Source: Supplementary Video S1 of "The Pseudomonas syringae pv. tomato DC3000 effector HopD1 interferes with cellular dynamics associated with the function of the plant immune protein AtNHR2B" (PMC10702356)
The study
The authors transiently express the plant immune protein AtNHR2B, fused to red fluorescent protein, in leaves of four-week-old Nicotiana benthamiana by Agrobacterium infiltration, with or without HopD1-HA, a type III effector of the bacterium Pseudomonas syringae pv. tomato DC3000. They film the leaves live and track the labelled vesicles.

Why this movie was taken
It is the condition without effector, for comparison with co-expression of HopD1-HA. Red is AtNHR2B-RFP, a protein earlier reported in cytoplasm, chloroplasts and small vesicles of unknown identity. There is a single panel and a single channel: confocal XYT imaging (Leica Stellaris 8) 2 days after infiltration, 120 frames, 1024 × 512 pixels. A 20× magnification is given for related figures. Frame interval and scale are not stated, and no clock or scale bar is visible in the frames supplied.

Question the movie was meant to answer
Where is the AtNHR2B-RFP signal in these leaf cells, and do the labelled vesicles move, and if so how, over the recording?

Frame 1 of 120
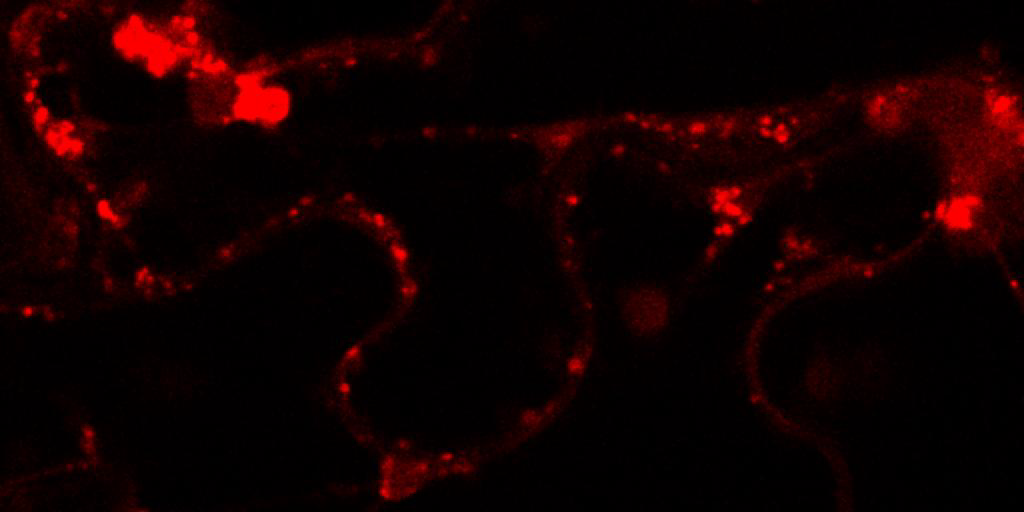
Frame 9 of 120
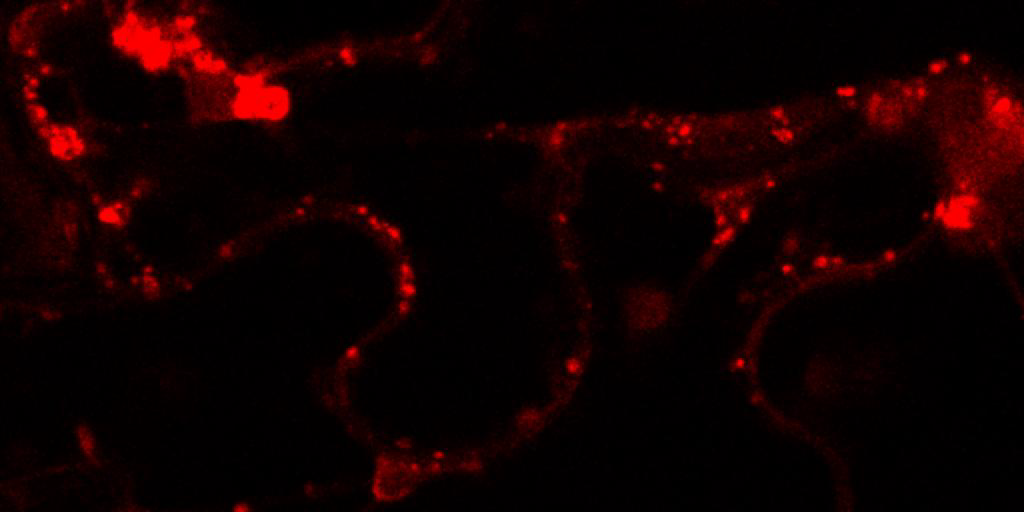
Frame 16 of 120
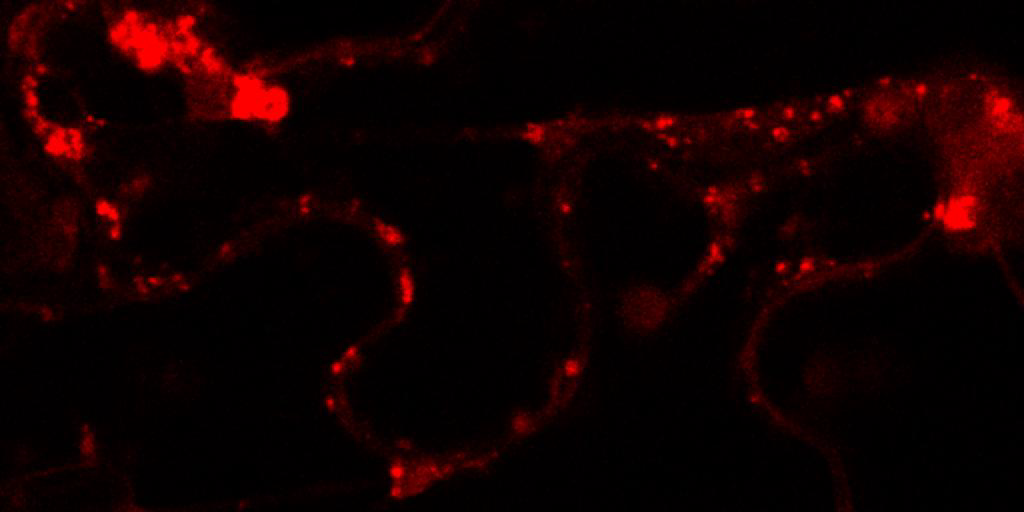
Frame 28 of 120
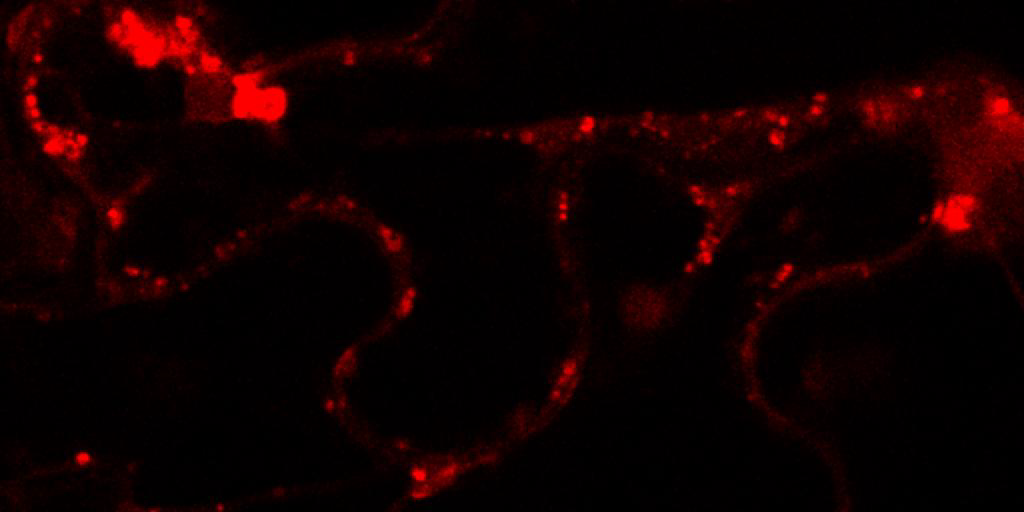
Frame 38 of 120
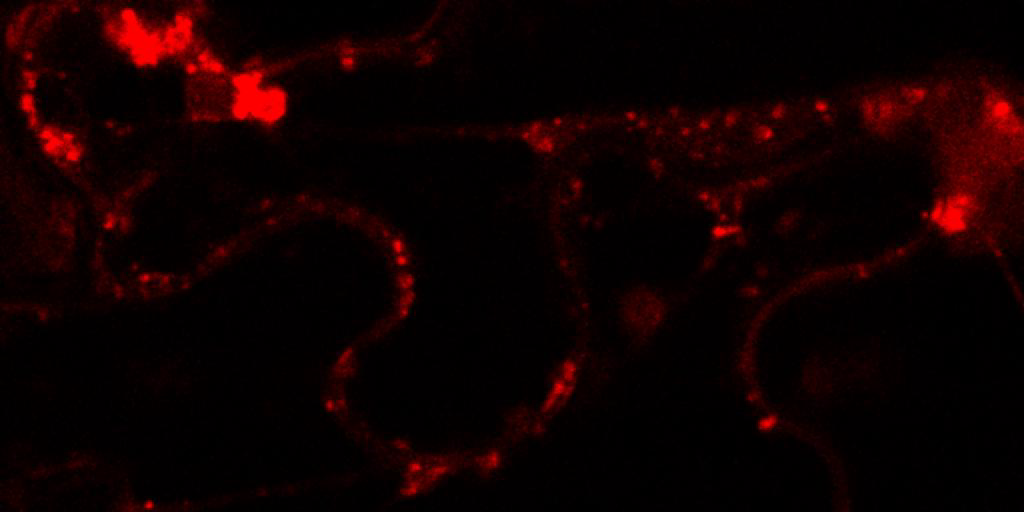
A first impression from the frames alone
One AtNHR2B punctum stays at the same cortical site for the whole movie while vesicles pass and queue beside it. Seen: in every close-up sheet a small punctum sits at the same spot on this band and shifts only with the slow drift of the leaf. Around it, vesicles arrive, pile up as a cluster and file (about 69-93) and leave (about 93-106). The notes treat parking as reversible, and their main example of a lasting punctum faded. This one never leaves, so there may be two classes: briefly parked vesicles and a truly fixed cortical site. Inference: it could be a plasma-membrane or ER-PM contact, a pit field, or a small immobile aggregate. A lasting cortical site would matter for a protein linked to immunity at the cell periphery, but its identity is unknown.

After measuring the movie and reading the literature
A near-fixed bright dot that briefly vanishes
In a leaf cell making a red-tagged immune protein, one bright dot keeps returning to the same place at the cell edge while others stream past, but it is not there without a break: it fades out for three frames near the start, dips again later and is fading at the end.

Untested, first: what this site is. There is one channel, no membrane, contact-site or pit-field marker, no bleaching recovery and no untransformed leaf, so neither its identity nor autofluorescence can be settled.

In leaf epidermal cells organelles run and pause in a thin cortical layer. The first reader saw one AtNHR2B-RFP dot that seemed never to move, and proposed a truly fixed class beside briefly parked vesicles.

Seen: the site is real. On the outer edge of the band a dot makes a vertical streak in the aligned kymograph, beside the oblique tracks of moving vesicles. It shifts about as much as the tissue does, and six other places on the edge are mostly empty. But a strict edge-only count finds it in 105 of 120 frames. It is lost in frames 6-8, dips in 29-30 and is fading in 118-120. Some single-frame losses may be compression.

The first gap is the informative one. Edge signal drops from a mean of 55 to 16, then returns to 41, not to its starting level. A spot of similar brightness appears 16 px away in frame 6. Focus and position are steady, and 0 of 11 other long-lived spots dip this way. I infer that one particle left and another took its place, but this was not tracked. Against it, a weak upper lobe persists, the signal returns to the same point, and no bright vesicle was found within 12 px at refilling.

Are there two classes? In this movie 21 of 163 spots held their place, with 4 of 135 for displaced positions. Followed for the full movie, 18 of 164 last at least 118 frames, and a fit with a plateau near 10% is better than one without. That favours a small long-lived group, against my first reading, although re-occupation in a loose window would look the same. The chosen dot is a poor example of that group because it is the one that drops out. In the single HopD1 movie 60 of 140 spots hold their place, with a high null of 14 of 63.

An ordinary parking place, held by one or successive vesicles, is my choice at 55%; a fixed structure is next at 30%.

The paper already plots 82 of 400 vesicles with near-zero displacement, and 178 with HopD1, without following sites. Pausing organelles and stable contact or pit-field puncta are known. Supplementary Figure 1, second row, looks like the Video_2 field but is labelled HopD1-GFP, so that comparison is uncertain. What is left as new is small: one site in one movie that loses and regains its signal.

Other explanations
1. A fixed cortical structure (ER-PM contact, pit field, immobile aggregate) that dips, perhaps with an extra vesicle beside it in frames 1-5. About 30%. For: exact return, drift with tissue, residual lobe, plateau in survival. Against: in frames 6-8 the edge signal (12-15) is far below its later level (31-41), so a constant fixed source does not suffice; 0 of 11 other long-lived spots dip like this; no marker.
2. One tethered vesicle wobbling out of the focal plane. About 10%. For: 5 px sideways step in frame 29 and return by 31. Against: the new spot nearby in frame 6.
3. Autofluorescence or wall debris. About 4%. For: falls less (105 to 91) than a nearby band strip (38 to 23). Against: near-loss within a few frames. Untestable here.
4. Compression or display artefact as the whole explanation. About 1%. Against: 105 of 120 frames and the empty edge positions. It may cause some of the single-frame losses.

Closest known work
Nearest: PMC10702356 (source, opened): same movie; plots a near-zero displacement class; does not follow any site. Left as new: only that one edge site in this movie loses and regains its signal.
PMC13680970 (opened, passages): organelles in N. benthamiana leaf epidermis alternate runs and wiggling pauses, longer when anchored to cortical microtubules. Same behaviour; mitochondria, peroxisomes and ER, with markers.
PMC5100027 (opened, passages): SYT1 stable puncta at immotile ER-PM contacts in N. benthamiana. Model for rival 1, with the markers missing here.
PMC12416715 (opened, passages): BRK1-YFP spots along walls in pit fields, shown by propidium iodide and aniline blue. Another model for rival 1; other protein and plant.
PMC8967837 (opened, passages): AtNHR2B-GFP in cytoplasm and highly dynamic punctae; no fixed site in the passages read.
PMC7064621 (opened, passages): AtNHR2B localization and interactors; no residence data in the passages read.

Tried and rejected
My earlier statement that survival shows no plateau: withdrawn after the full-length test (a check against). My earlier statement that full brightness returns: corrected to about three quarters. Peak tracking in a 5 px window jumped between lobes. Median linking (25 of 207; 60 of 191) had no null. The occupancy test and the survival tracker accept the upper lobe, so they score this site as 98% occupied and as lasting 120 frames; that is against my reading, and neither shows single-particle identity. Video_2 survival is fitted about as well by one exponential. Mid-band drift is biased by parked vesicles. Target CV in a check is inflated by filter edges and unused. The contact test for a passing vesicle was negative within 12 px.

